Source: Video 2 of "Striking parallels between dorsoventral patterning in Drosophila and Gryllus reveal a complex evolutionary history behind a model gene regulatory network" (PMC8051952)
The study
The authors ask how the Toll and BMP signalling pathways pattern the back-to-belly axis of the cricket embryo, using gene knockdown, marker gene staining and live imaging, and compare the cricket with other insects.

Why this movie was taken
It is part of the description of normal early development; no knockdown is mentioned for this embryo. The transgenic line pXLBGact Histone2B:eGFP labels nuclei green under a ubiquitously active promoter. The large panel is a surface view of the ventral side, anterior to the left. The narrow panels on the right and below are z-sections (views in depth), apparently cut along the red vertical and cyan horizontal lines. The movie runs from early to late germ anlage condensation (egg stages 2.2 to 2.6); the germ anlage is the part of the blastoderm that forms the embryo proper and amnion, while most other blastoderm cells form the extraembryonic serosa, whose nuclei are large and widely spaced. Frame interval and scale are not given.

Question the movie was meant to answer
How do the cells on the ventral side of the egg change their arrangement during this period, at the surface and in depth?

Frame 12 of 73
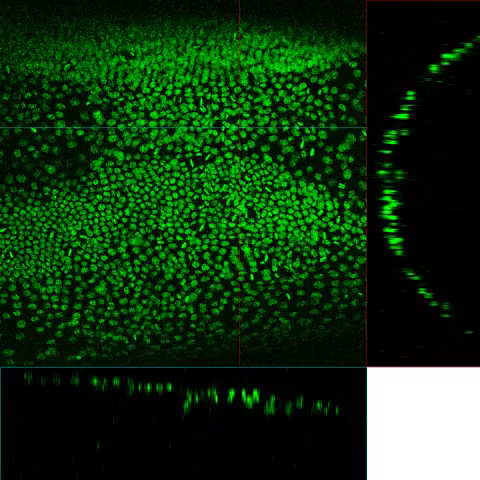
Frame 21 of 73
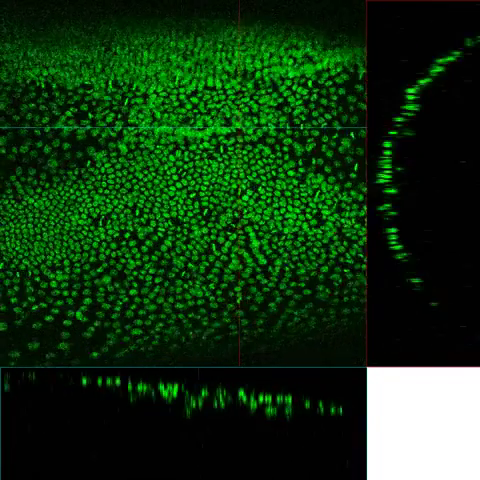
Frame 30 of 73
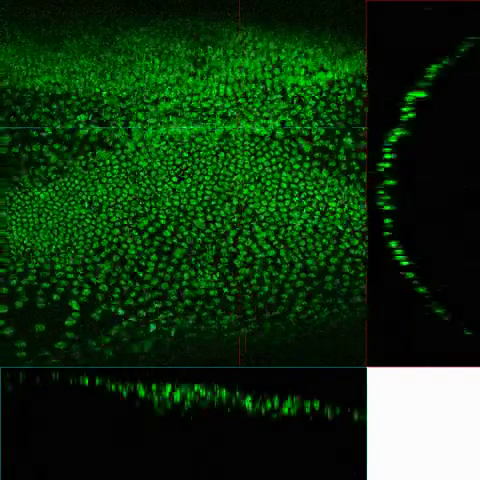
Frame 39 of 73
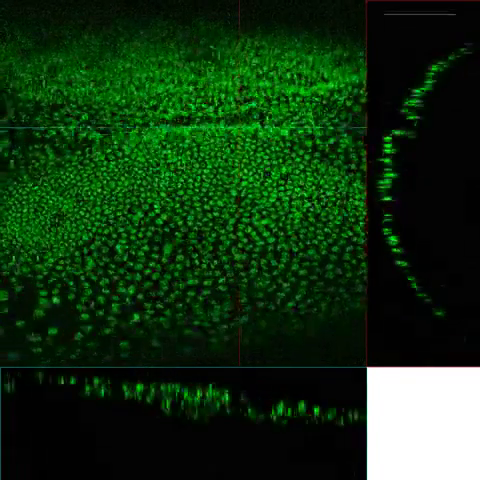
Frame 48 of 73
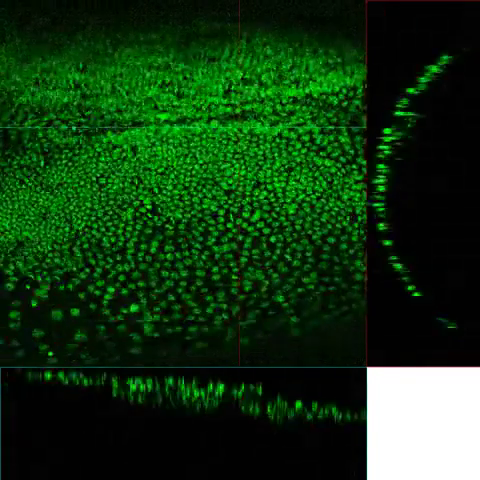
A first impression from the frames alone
Possible mitotic lull while ventral cells internalize, with divisions common before and returning during closure. Seen: metaphase bars and anaphase pairs are frequent at about frames 7-21. They are hard to find at about 27-55, when the cleft opens and nuclei go deep, and are evident again at about 61-72 as the midline seals. Established: in Drosophila, mitosis in the presumptive mesoderm is held back during ventral invagination because rounding interferes with the cell shape changes. Inference: the cricket may also separate proliferation from internalization in time, perhaps across the anlage and not only in the mesoderm. Main caveat: the images are dimmer and less crisp at about 27-47, so bars could be missed, and the file holds only about 25 distinct time points.

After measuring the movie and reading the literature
Apparent division pause is largely video compression
Dividing nuclei seem almost to vanish from this cricket embryo while its belly cells sink inwards, but a sharp published still from that period shows about twelve of them, so a stop in division is ruled out at that time point, while a milder dip cannot be excluded from such a compressed video.

As the cricket germ anlage condenses, two dense plates approach the ventral midline and the cells between them sink inwards. The first reader saw many dividing nuclei before this, few during it and some again at the end, and suggested that the embryo separates division from internalisation.

Three tests that this needs could not be run: counts in uncompressed stacks, a mitosis stain, and forced division. What follows rests on one embryo.

The dip is visible in the posted movie. A thin-bar filter finds 56-111 objects per image at frames 2-20, 6-12 at 29-53 and 18-32 at 56-71. Sharpness halves over the same period, from 0.66 to 0.33, and hardly recovers; frames 33 and 45 are blocky and smeared. A chromosome plate is two or three pixels wide here, just what compression removes first.

Two checks speak against a stop in division. I re-compressed three sharp early frames, in which divisions are obvious, and scored the strongest candidates in shuffled order. Clear bars fell from 25 of 30 to 4 of 25; the supposed lull gives 7 of 55. Scarcity in such images is therefore weak evidence of absence. Second, Figure 4-figure supplement 1 prints sharp stills of this embryo. Panel A matches frames 1-2. Panel B (05:20) matches about frames 41-44 by landmarks. I count about 12 mitotic figures there, including paired bars at a dark hole that is only a smudge in the movie, against about 30 in A and 15 in C (09:00). These counts were not blinded, and B is one of about ten time points in the claimed lull.

Several measurements keep a milder dip alive. Degraded early frames 2-14 still give more filter hits (18-40) than frames 29-53. Late frames give more than frames 29-53 at similar sharpness, and 17 of 60 clear bars against 7 of 55. Brightness explains this only in part. Stills B and C do not differ, but could hide a difference approaching twofold.

So a complete lull is ruled out at one time point, an early fall is probably real, and a partial minimum with recovery is possible (20-25%). Why division would fall is untested; crowding is inference. The sinking cells themselves cannot be scored, so a mesoderm-specific block like that of Drosophila, where tribbles and fruhstart repress division during invagination, is neither shown nor excluded.

In the passages I read, the paper does not discuss division timing. The other movies are too coarse to test it.

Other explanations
1. Complete lull across the anlage. Refuted at one time point by still B (about 12 figures). Under 5%.
2. Partial dip with recovery. For: late excess in filter counts and in shuffled scoring (17/60 against 7/55). Against: stills B about 12 and C about 15 are not distinguishable, though with such counts a difference approaching twofold would also be missed. About 20-25%.
3. Fall without recovery as density rises. For: stills about 30, 12, 15; filter fall across sharp frames 2-20. Against: the late excess in the movie; one embryo; thin interphase nuclei inflate early filter counts. About 60% that a lasting fall is real; it adds to the compression explanation. The role of density is untested.
4. Block confined to mesoderm, as in Drosophila. Established in flies. Bars are seen near the bridge at frame 19, but after the cleft opens the midline cannot be scored in movie or still. Cannot tell.
5. Regional division: in still B figures lie mainly in the anterior half and lower rim, with about one possible pair in the posterior lower quadrant. One time point; a lead only.
6. Bleaching: poor fit. Mean signal falls about 17% at most and recovers, while sharpness does not.

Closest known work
PMC7054018 (opened at keyword passages), nearest known: review stating that the Twist targets tribbles and fruhstart repress divisions that otherwise disrupt Drosophila mesoderm invagination. Same idea: division held back while ventral cells go in. Differs: fly, mesoderm, genetic tests. Left as new: only the possibility of a milder, anlage-wide fall in a cricket, not established here.
PMC6047830 (opened at keyword passages): Tribolium live tracking; no mitotic pause at mesoderm internalisation in the passages read.
PMC9259616 (abstract only): Gryllus cycle length varies with local nuclear density in the syncytial blastoderm; same species, earlier stage.
PMC6794076 (abstract only): Tribolium Fog and mesoderm internalisation; no mention of division in what I saw.

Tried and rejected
- Raw bar-filter counts as a mitotic index: they follow sharpness and include serosal nuclei and compression blocks.
- Compression as the sole cause: rejected, since degraded early frames 2-14 still exceed frames 29-53.
- Brightness as the cause of the late excess: only partial, since frames 51-55 are as bright as late ones.
- Other movies as replicates: too coarse.
- Midline-specific count: too deep and blurred once the cleft opens.
- Exact frame for still B: no pixel registration possible; landmarks give about 41-44.
- Searches for a mitotic pause at internalisation in crickets or beetles found none; titles, abstracts and openings only.

